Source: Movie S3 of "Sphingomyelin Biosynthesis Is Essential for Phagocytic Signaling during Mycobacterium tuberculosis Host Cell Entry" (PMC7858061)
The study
The authors block sphingolipid production in cultured macrophages and dendritic cells, with drugs or by gene knockout, and test what this does to the uptake of Mycobacterium tuberculosis, its relative Mycobacterium marinum and zymosan particles, and to signalling at the cell surface.

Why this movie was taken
It is a control, with no sphingolipid block. It shows a live wild-type RAW264.7 cell (mouse macrophage line) transfected with dectin-1-GFP (green), a tagged cell-surface receptor that recognises microbes. The red rods are M. marinum expressing mCherry, added at 25 bacteria per cell and spun down briefly onto the cells before imaging. Single panel, confocal time-lapse, one image every 15 s, 80 frames; the printed clock runs from 0 to 1185 s (about 20 min). Scale bar 5 µm. Movie S4 is a similar recording of a different field.

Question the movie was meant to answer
Where is dectin-1 in the cell over time, and does its distribution change, or not, where bacteria touch the cell?

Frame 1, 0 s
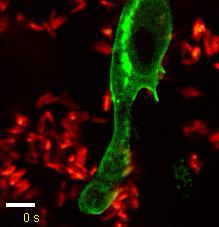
The macrophage is deciding, contact by contact, whether to engulf the mycobacteria around it. Dectin-1 is a transmembrane lectin best known for binding fungal β-glucan. In other work, clustered dectin-1 signals through Src-family kinases and Syk to drive actin-based phagocytic cups. Mycobacteria lack β-glucan, but a branched α-glucan from M. tuberculosis has been identified as a dectin-1 ligand, and macrophages without dectin-1 took that bacterium up normally [PMC7618678], so receptor binding need not decide entry. Sphingolipid synthesis is intact in this cell, so it sets the baseline for how the receptor behaves at bacterial contacts.

At the start, dectin-1-GFP outlines the whole surface as a thin rim, with a much brighter elongated pool beside the dim oval that is probably the nucleus. That pool is likely receptor in the Golgi or recycling membranes, perhaps swollen by overexpression. The cell is polarised, its body tapering through a narrow neck into a long process with a rounded tip. Below the body, a thin, receptor-rich projection curves beside a bacterium, which could be an early cup or simply a ruffle.

Several M. marinum lie against the body and neck, and a clump abuts the process tip. Signals overlap along the process, but one optical section cannot separate bound from internalised rods. Dectin-1 is not clearly concentrated at most contacts; most bacteria, including the large neighbouring cluster, remain outside.

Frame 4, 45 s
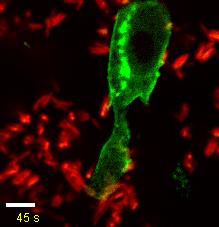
The macrophage is remodelling its actin-supported surface within seconds, pulling in one end while a ruffle collapses beside the nucleus. The thin projection curls by 15 s, broadens into a lobe by 30 s and is now a short point, with no bacterium visibly enclosed. That favours the ruffle over the early cup I offered before. The process has lost its rounded tip, mostly within 30 s, and now ends against the bacterial clump. Actomyosin contraction with loss of adhesion could explain this, although part of the tip may have left the focal plane.

Bacteria keep arriving: a rod now lies along the flank beside the nucleus, and others meet the shortened tip. Signals overlap at the tip, but dectin-1 there is no brighter than the rest of the rim. One contact on the side of the process shows a brighter dectin-1 spot, which could be local clustering or folded membrane and must persist to count. The internal pool stays bright and beaded, with no visible redeployment toward bacteria.

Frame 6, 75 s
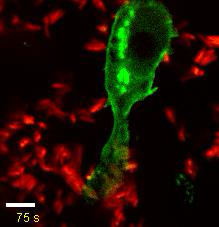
The macrophage is probing its surroundings with short-lived protrusions while its long process keeps withdrawing or thinning. The point below the body swings outward by 60 s and narrows to a spike by 75 s, and new spikes sprout from the flank beside the nucleus, near a rod. Such turnover is probably driven by local actin assembly and disassembly, and none of these protrusions visibly encloses a bacterium.

At the far end of the process, dectin-1 goes from a continuous rim to a dim, mottled patch overlapping mCherry. Membrane leaving the focal plane over or under bacteria would explain this as well as true uptake or receptor loss.

The bright dectin-1 spot on the side of the process has faded although its rod remains, which weakens the clustering reading. A small overlap spot on the opposite edge lasts through 60 and 75 s and is the better candidate, though still unproven. The internal pool now shows a gap between its upper beads and a rounded lower mass, probably from membranes shifting within the section.

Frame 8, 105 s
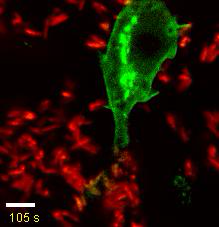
The macrophage keeps probing bacteria at its surface without visibly enclosing any, while its long process continues to pull out of this optical plane. The continuous dectin-1 rim now ends in a short stump. Beyond it, only broken, dim patches overlap mCherry, perhaps retraction remnants stuck to the bacterial clump or membrane above or below the section. The edge spot I favoured as a clustering candidate can no longer be followed there.

Beside the nucleus, a thin membrane loop appears at 90 s and is replaced by a filled lobe by 105 s, as expected of a ruffle. Above it, a spike lengthens until its tip overlaps a rod, perhaps a filopodial contact. At its base, dectin-1 rings a small dark spot lacking mCherry, which could be a macropinosome or folded membrane. At the neck, short prongs flank a rod's end at 90 s, but only a spike remains by 105 s as the rod sits slightly farther away.

The internal pool is more continuous again, supporting shifting membranes rather than lasting separation.

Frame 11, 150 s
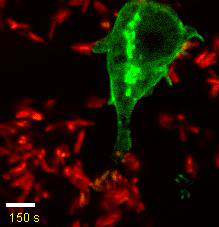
The macrophage is now keeping hold of some bacteria, and its protrusions are forming beside them. On the flank by the nucleus, rods that meet the surface by 120 s remain there through 150 s, with dectin-1 and mCherry overlapping along the contact. The spike above them becomes an arched flap by 150 s. Actin assembly probably drives it, and it could be one lip of a cup, but no opposing lip or closure is visible, so a ruffle fits too. Farther down, the earlier point collapses by 120 s, and by 150 s a new spike lies alongside another rod.

On the opposite flank, a lobe grows from 120 s until its tip meets a rod end-on. Its dectin-1 is no brighter than the general rim, and the overlap elsewhere could be close apposition rather than recruitment.

The dark ring at the spike base is gone by 120 s, favouring folded membrane over a lasting macropinosome. The process stump shortens little further, and faint dectin-1 still lies over the bacterial clump beyond it, so part of the process may persist above or below this section. The internal pool stays put.

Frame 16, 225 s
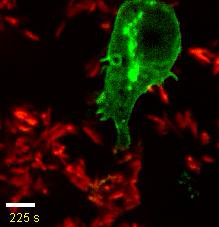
The macrophage is reshaping its membrane vigorously, and some of it has probably been taken in as fluid rather than as bacteria. The lobe opposite the nucleus loses its end-on rod, ruffles by 180 s and shrinks by 195 s. By 210 s a dectin-1-lined ring, about 2 µm across, lies just inside that site and persists at 225 s. Its lumen lacks mCherry, so a macropinosome fits best, though an older vacuole moving into focus is possible.

On the nuclear flank, the arched flap curls down over rods by 165 s and flattens into the surface by 180 s, with no rod visibly enclosed, which favours a ruffle. The upper contacts are gone by 195 s, so the hold I described was only partial. Lower down, a mCherry–dectin-1 spot sits in a shallow notch at 210 and 225 s, beside a rod attached end-on. That could be an early cup, but recruitment is unproven.

Near the neck, a broad ruffle overlaps a rod at 210 s, then breaks into short folds. The internal pool stays put.

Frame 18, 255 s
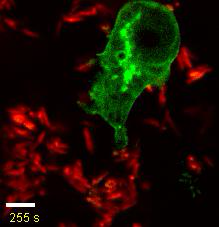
The macrophage is carrying its new vesicle inward while spreading membrane on both sides near bacteria. The dectin-1-lined ring moves from just under the surface to the edge of the internal pool, mostly by 240 s, and is smaller than at 225 s. Inward movement and shrinkage support a macropinosome over an old vacuole. In other cells, dynein carries such vesicles along microtubules while water loss and membrane recycling shrink them; both are probable here. Its lumen still lacks mCherry.

On the nuclear flank, the curved spike folds back by 240 s and merges into a broad lobe by 255 s. The lobe's faint edge now overlaps the attached end of the end-on rod, which could begin engulfment or simply be membrane above or below it. The notch spot persists, making stable attachment more likely, but is not growing. A newly arrived rod pair lies against this flank without brighter dectin-1.

Opposite, the short folds fuse into a sheet overlapping hazy mCherry at 240 s, then widen the body; no rod is visibly enclosed.

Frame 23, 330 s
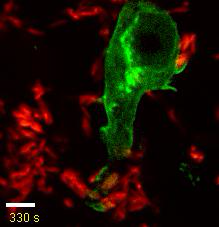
The macrophage has probably engulfed its first bacterium in this movie and delivered it to the perinuclear pool. The lobe I left undecided extends along the end-on rod at 270 s and beyond it by 285 s. The rod lies within the cell outline by 300 s, turns and moves about 3 µm to the pool by 315 s, then fades into it by 330 s. That is about 0.2 µm/s, within the speed range of dynein motors in vitro but several times faster than bead phagosomes average in other macrophages [PMC5719076]; a short motor-driven run is probable, and a rod pushed by the cell edge or sliding above or below the cell isn't excluded.

Dectin-1 along this rod exceeds the surrounding cytoplasm from 285 s and is nearly four times the resting rim. That could be recruitment, but the bacterium-free lobe at 30 s and vesicle at 210 s were about as bright, so membrane wrapped tightly around the rod is enough to explain it. The leftover lobe ruffles and is replaced by a spike, while the notch rod stays outside.

Farther up, a bright dectin-1 flap curves under the rod pair by 330 s, a possible new cup. The macropinosome is last clear at 285 s, and the process has broadened.

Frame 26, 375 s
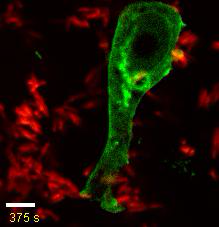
The macrophage now holds a bacterium in a roomy, dectin-1-lined vacuole beside the nucleus, which strengthens the engulfment reading. A mCherry spot re-emerges in the perinuclear pool at 345 s; by 360 s a dectin-1 ring with a dark lumen surrounds that site, and at 375 s a short rod lies along one side of it. Receptor carried in on the phagosome membrane would explain the ring, without showing active recruitment. The extra space could come from fusion with the macropinosome, but that fusion was not seen.

At the rod pair, the flap extends outward by 345 s, curls toward the rods at 360 s and is gone by 375 s. Visible closure is lacking, yet a compact dectin-1–mCherry spot remains at the edge, possibly a partial cup.

The process becomes nearly continuous to the bacterial clump by 345 s and keeps that forked tip, so the earlier "withdrawal" was probably largely membrane leaving the focal plane, although renewed spreading could contribute.

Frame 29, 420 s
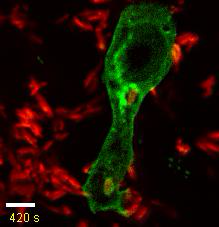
The macrophage is carrying its bacterial vacuole toward the neck. The vacuole moves nearly 4 µm between 375 and 420 s, about twice as far as the nucleus, so part is whole-body movement and the rest is probably its own transport. The dark space beside its rod narrows at 390 s and is barely visible by 405–420 s, while the rod turns from oblique toward lengthwise. Fluid loss could close the space, but the turning rod or a shifted section would look the same.

In the process, a hazy mCherry–dectin-1 patch sharpens by 405 s into a compact rod within the cell outline, a possible second uptake whose entry was not seen. Membrane bridges the forked tip, and by 420 s two dectin-1-lined lips flank bacteria there, a candidate cup.

At the rod pair, the overlap spot is gone by 390 s, weakening my partial-cup reading; one rod then swings flat against the surface without clear dectin-1 enrichment. A small mCherry-free vesicle appears nearby at 405 s, possibly a macropinosome.

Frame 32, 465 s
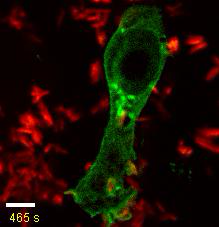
The macrophage is committing its process end to the bacterial clump while its nucleus and organelles move that way. At the tip, the two lips meet by 435 s in a nearly complete dectin-1 ring around mCherry, the best candidate cup so far. The ring loosens at 450 s, and by 465 s a smaller ring surrounds a bacterium beside a new membrane sheet. Closure is plausible, but overlapping folds could mimic it, and tightly curved or doubled membrane could brighten dectin-1 without recruitment. The opposite corner also sends out a spike overlapping a rod.

The vacuole's dark space is open again beside its rod from 435 s, which favours rotation or a shifted section over steady shrinkage. The vacuole travels about 4 µm into the widening neck, roughly twice as far as the nucleus, suggesting its own transport, probably along microtubules. The long receptor strip beside the nucleus is fading, and bright dectin-1 is left mainly as clusters between nucleus and vacuole. Receptor may be gathering at that pole or dispersing, but the strip may equally be leaving this section as the cell moves.

The flank rod remains outside, with only a small dectin-1 tuft at its base by 465 s.

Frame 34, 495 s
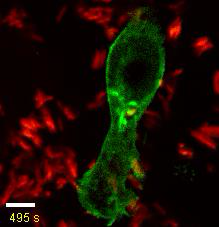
The macrophage is shifting its body toward the process, while several bacterial contacts prove temporary. The nucleus moves about 1 µm toward the neck, and the rear end narrows and dims, probably by actomyosin-driven retraction, though some membrane may have left the section. The vacuole's bacterium turns and swings about 1.6 µm, mostly across the neck and only slightly back; with the nucleus advancing, the gap between them closes. This fits a rod tumbling within its vacuole, or a brief change of direction, rather than steady travel into the process. The receptor strip once lying along the nucleus has nearly gone from this section, leaving dectin-1 clusters at the nuclear pole facing the vacuole.

At the process tip, the small dectin-1 ring is gone by 480 s and its bacterium is not seen inside, which weakens my cup-closure reading. The corner spike retracts by 495 s, and the rod within the process blurs, leaving that uptake uncertain.

The upper flank rod detaches by 480 s and its dectin-1 tuft disappears. Lower down, a small dectin-1–mCherry contact persists, as does a rod lying along the process side with membrane extending beside it; neither proves receptor recruitment.

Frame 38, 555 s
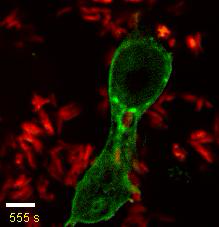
The macrophage is pulling its rear forward, drinking in fluid at the opposite end and keeping its swallowed bacterium in a loose vacuole. The rear edge rounds up and advances about 3 µm, mostly by 555 s, leaving a thin tether against bacteria; rear actomyosin contraction probably drives this. The nucleus and vacuole shift together by roughly 1.5 µm, so the vacuole is largely carried along. Its rod turns from crosswise to lengthwise inside a persistent dectin-1 rim, which supports tumbling.

At the process end, ruffles smooth into a pointed edge. A small dectin-1 ring appears at that edge by 525 s and lies deeper and larger by 555 s, without clear mCherry, fitting another macropinosome. A dectin-1-associated rod now lies nearer the neck, perhaps the uncertain second uptake moving inward, or another rod entering focus.

The flank contact loses mCherry by 510 s, while a nearby dectin-1 spot persists without it, so bright dectin-1 need not mark a bacterium. A membrane hook beside a notched rod remains unclosed.

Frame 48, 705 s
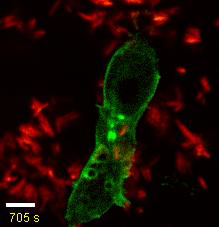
The macrophage has probably captured a second bacterial cargo, this time with its entry visible. Where the process meets the large cluster, membrane rises against rods by 585 s, flaps around mCherry at 600 s and folds into a lobe by 630 s. By 660 s a dectin-1-lined compartment with a dark lumen and mCherry along its wall lies just beneath the surface, and it persists to 705 s. Actin-driven cup closure fits this, though a deep pocket still open outside this section isn't excluded. Dectin-1 overlaps mCherry brightly at the flap, so local enrichment is possible, but folded membrane would look similar.

Nearby rings without mCherry, one bright and about 2 µm across at 705 s, suggest continuing macropinocytosis.

The first vacuole keeps its dark space until 675 s; by 705 s only a rod is clear, beside a compacted dectin-1 pool. The rear briefly spreads a dim sheet back along its tether around 600 s, so retraction wasn't steady; the nucleus then advances as the neck widens.

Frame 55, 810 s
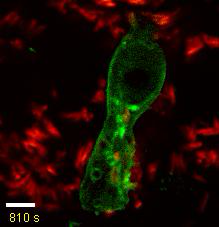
The macrophage has probably swallowed another bacterium at the process end while drawing that end back. The lobe touching a bacterium at the corner closes around mCherry by 735 s and curls into a broad flap beneath it by 750 s. By 780 s mCherry lies inside the outline, and by 810 s a rod sits about 5 µm deeper. A cup closing by actin assembly, then motor-driven phagosome transport, fits this sequence, though seal and depth are unproven. Dectin-1 marks the flap, but folded membrane could explain its brightness.

The process tip shortens and narrows, leaving a dectin-1 fragment beyond it, as retraction remnants would. The nucleus reverses about 2 µm rearward, and the first phagocytosed rod and dectin-1 pool follow as the neck tightens, suggesting contraction.

The second cargo's compartment stays in place with mCherry in its lumen, narrowing by 810 s, so this cargo has been held for over two minutes. The mCherry-free ring fades by 780 s; one reappears at nearly the same spot by 810 s, perhaps the same vesicle moving through the section. A rod near the flank gains no dectin-1 enrichment.

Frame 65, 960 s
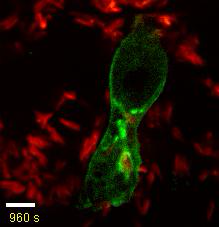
The macrophage is surrounding its swallowed bacterium with a dectin-1-rich compartment in its process. The rod taken in at the process end lies beside a bacterium-free dectin-1 ring at 825–840 s. By 855–870 s that ring is no longer separate and bright dectin-1 encircles the rod, as expected if the vesicle fused with the phagosome, although fusion itself was not seen. The bright flap on the neighbouring edge then merges with this region by 885–900 s, and from 915 s one ring encloses mCherry, tightening by 960 s to about 2 by 4 µm. The flap may have added membrane, another bacterium or both.

Dectin-1 there is about five times the resting rim, brighter than most bacterium-free folds in this cell. The flap was just as bright while bacteria lay beside it, however, so stacked or delivered membrane could account for this without recruitment.

Nearer the opposite edge, the second cargo's compartment persists, with faint mCherry in its dark lumen and an elongated rod from 885 s. The small bacterium-free ring nearby is lost by 885 s.

The process tip spreads into a thin sheet, sends out a corner spike at 915–930 s, then withdraws it. Rods along the flank still gain no dectin-1, so contact alone is not enough. The neck rod and nucleus barely move.

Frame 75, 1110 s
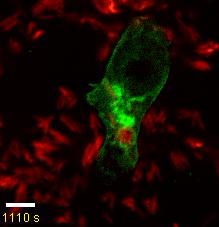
The macrophage is capturing another mycobacterium, this time at its neck, with the most complete view of entry so far. A rod touches the flank by 1005 s with little added dectin-1. Overlap is bright by 1035 s, membrane lines both sides of the rod by 1065–1080 s, and by 1110 s mCherry lies inside the outline beside the dectin-1 pool. Local actin assembly probably drives this cup, although its seal is unproven. Dectin-1 rises to about four times the resting rim after contact, but bacterium-free folds reach that too, so recruitment isn't needed; rods lower on this flank still show none.

The older phagosome rounds up to about 3 µm by 1035 s. Its dectin-1 becomes lopsided by 990 s: the side facing the pool stays bright while the far side falls by over a third. Traffic between pool and phagosome could do this, as could pool membranes pressed against it. From 1035 to 1110 s the phagosome moves about 3.5 µm toward the nucleus, more than half of it in the last 15 s as the process end shortens sharply, so contraction may help motors here. A dimmer mCherry compartment, probably the second cargo, also reaches the pool by 1080–1110 s.

The nucleus shifts about 1.5 µm rearward, mostly by 1035 s. The process end retracts and respreads around 1065–1080 s before its final shortening; a fading dectin-1 trail at 990–1035 s resembles retraction remnants.

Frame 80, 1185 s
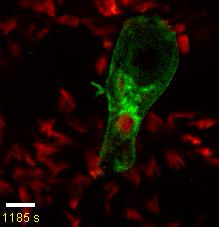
The macrophage has kept its newest bacterium inside, which strengthens the uptake reading at the neck. By 1125 s dectin-1 lines both sides of the rod, and by 1185 s it rings the rod about 2 µm from the edge. The rod, the large phagosome and the nucleus shift rearward together by about 2 µm, so whole-body movement probably accounts for most of this travel.

The large phagosome stays full of mCherry, and dectin-1 still caps its nuclear side about twice as brightly as its far side, so the lopsided coat lasts. Dimmer mCherry compartments lie on either side of the pool at 1125–1140 s, probably earlier cargo gathering there. The pool loosens into beads.

Beside the new phagosome, the flank lobe ruffles, sprouts spikes and collapses to a forked projection without contacting a rod. Dectin-1 also brightens at the process tip without mCherry, probably in folded membrane, while rods meeting the rear and process flank gain none. Over the movie, dectin-1 marks internalised cargo and folds more consistently than bacterial contact itself.

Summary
The macrophage samples bacteria with short-lived, probably actin-driven ruffles and spikes, and engulfs only a few of those it touches. At 0 s dectin-1 outlines the surface and fills a perinuclear pool, probably Golgi or recycling membrane. Until about 255 s contacts mostly come and go, while an mCherry-free vesicle, probably a macropinosome, forms and moves inward (210–255 s). A lobe then extends along a flank rod, which reaches the pool by 315–330 s and lies in a dectin-1-lined vacuole from 360 s. Further probable uptakes follow at the process: one at 585–660 s, whose compartment stays visible past 885 s, and one at 735–810 s, whose rod is probably the one ringed by bright dectin-1 from 870 s; a flap merging there by 900 s may have added more. The clearest entry is at the neck (1005–1110 s). The nucleus shifts toward the process until about 705 s, then back as the process shortens. By 1185 s two dectin-1-ringed bacterial compartments flank the receptor pool; dimmer ones lay beside it at 1125–1140 s. One optical section cannot prove that each is sealed.

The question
Largely answered for surface contacts, partly for uptake. Dectin-1 lies along the plasma membrane, in ruffles, in an internal pool and around internalised cargo throughout. Touching bacteria does not generally change it: rim beside rods averages 1.06 times the bacterium-free rim after removing mCherry bleed-through. Where membrane wraps a rod, dectin-1 rises to about 3–4 times the typical rim (285–300, 630–660, 1035–1080 s), but folds and vesicles without bacteria reach the same range, so wrapping is enough to explain it. Only the process cargo and the flap beside it exceed this (about 5–6 times, 825–1035 s), perhaps through stacked or delivered membrane. The internal pool does change: its strip beside the nucleus fades between 330 and 510 s, and the area of bright internal dectin-1 falls by about 80% from 300 to 600 s while the rim hardly dims, then partly recovers. The companion Movie S4 also shows a lobe wrapping rods, but stronger bleed-through there prevents the same measurement. Neither recording tests sphingolipids, since no blocked cell is shown.

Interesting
1. Capture is selective: many rods touch, few enter. Successful contacts coincide with a local protrusion, so actin readiness or another receptor may be limiting; macrophages lacking dectin-1 take up M. tuberculosis normally [PMC7618678]. Moderately sure; contact outside the section is missed. Test with volumetric imaging of an actin reporter and a plain membrane marker alongside dectin-1, scoring every contact.

2. The receptor pool leaves its strip beside the nucleus and reforms as clusters between phagosomes, and the large phagosome carries more dectin-1 on the side facing the pool from 990 s. Receptor may pass between pool and phagosome, or pool membranes may only press against it; some of the fading may be a shifted section. Fully internalised Candida showed very little dectin-1 in another study [PMC3694848], so its persistence here is unexpected and could reflect overexpression. The relocation is fairly sure, its cause is not. Test by photoactivating dectin-1 in the pool or on a phagosome, with Golgi and Rab11 markers.

3. Bacterial compartments are sometimes roomy (375 s) and one reaches about 3 µm (1035 s). An mCherry-free ring beside a swallowed rod (825–840 s) gives way to bright dectin-1 around that rod (855–870 s), which fits vesicle–phagosome fusion, though fusion itself was not seen and confidence is modest. Test with fluid-phase dextran pulses and fast three-dimensional imaging, with and without macropinocytosis inhibitors.

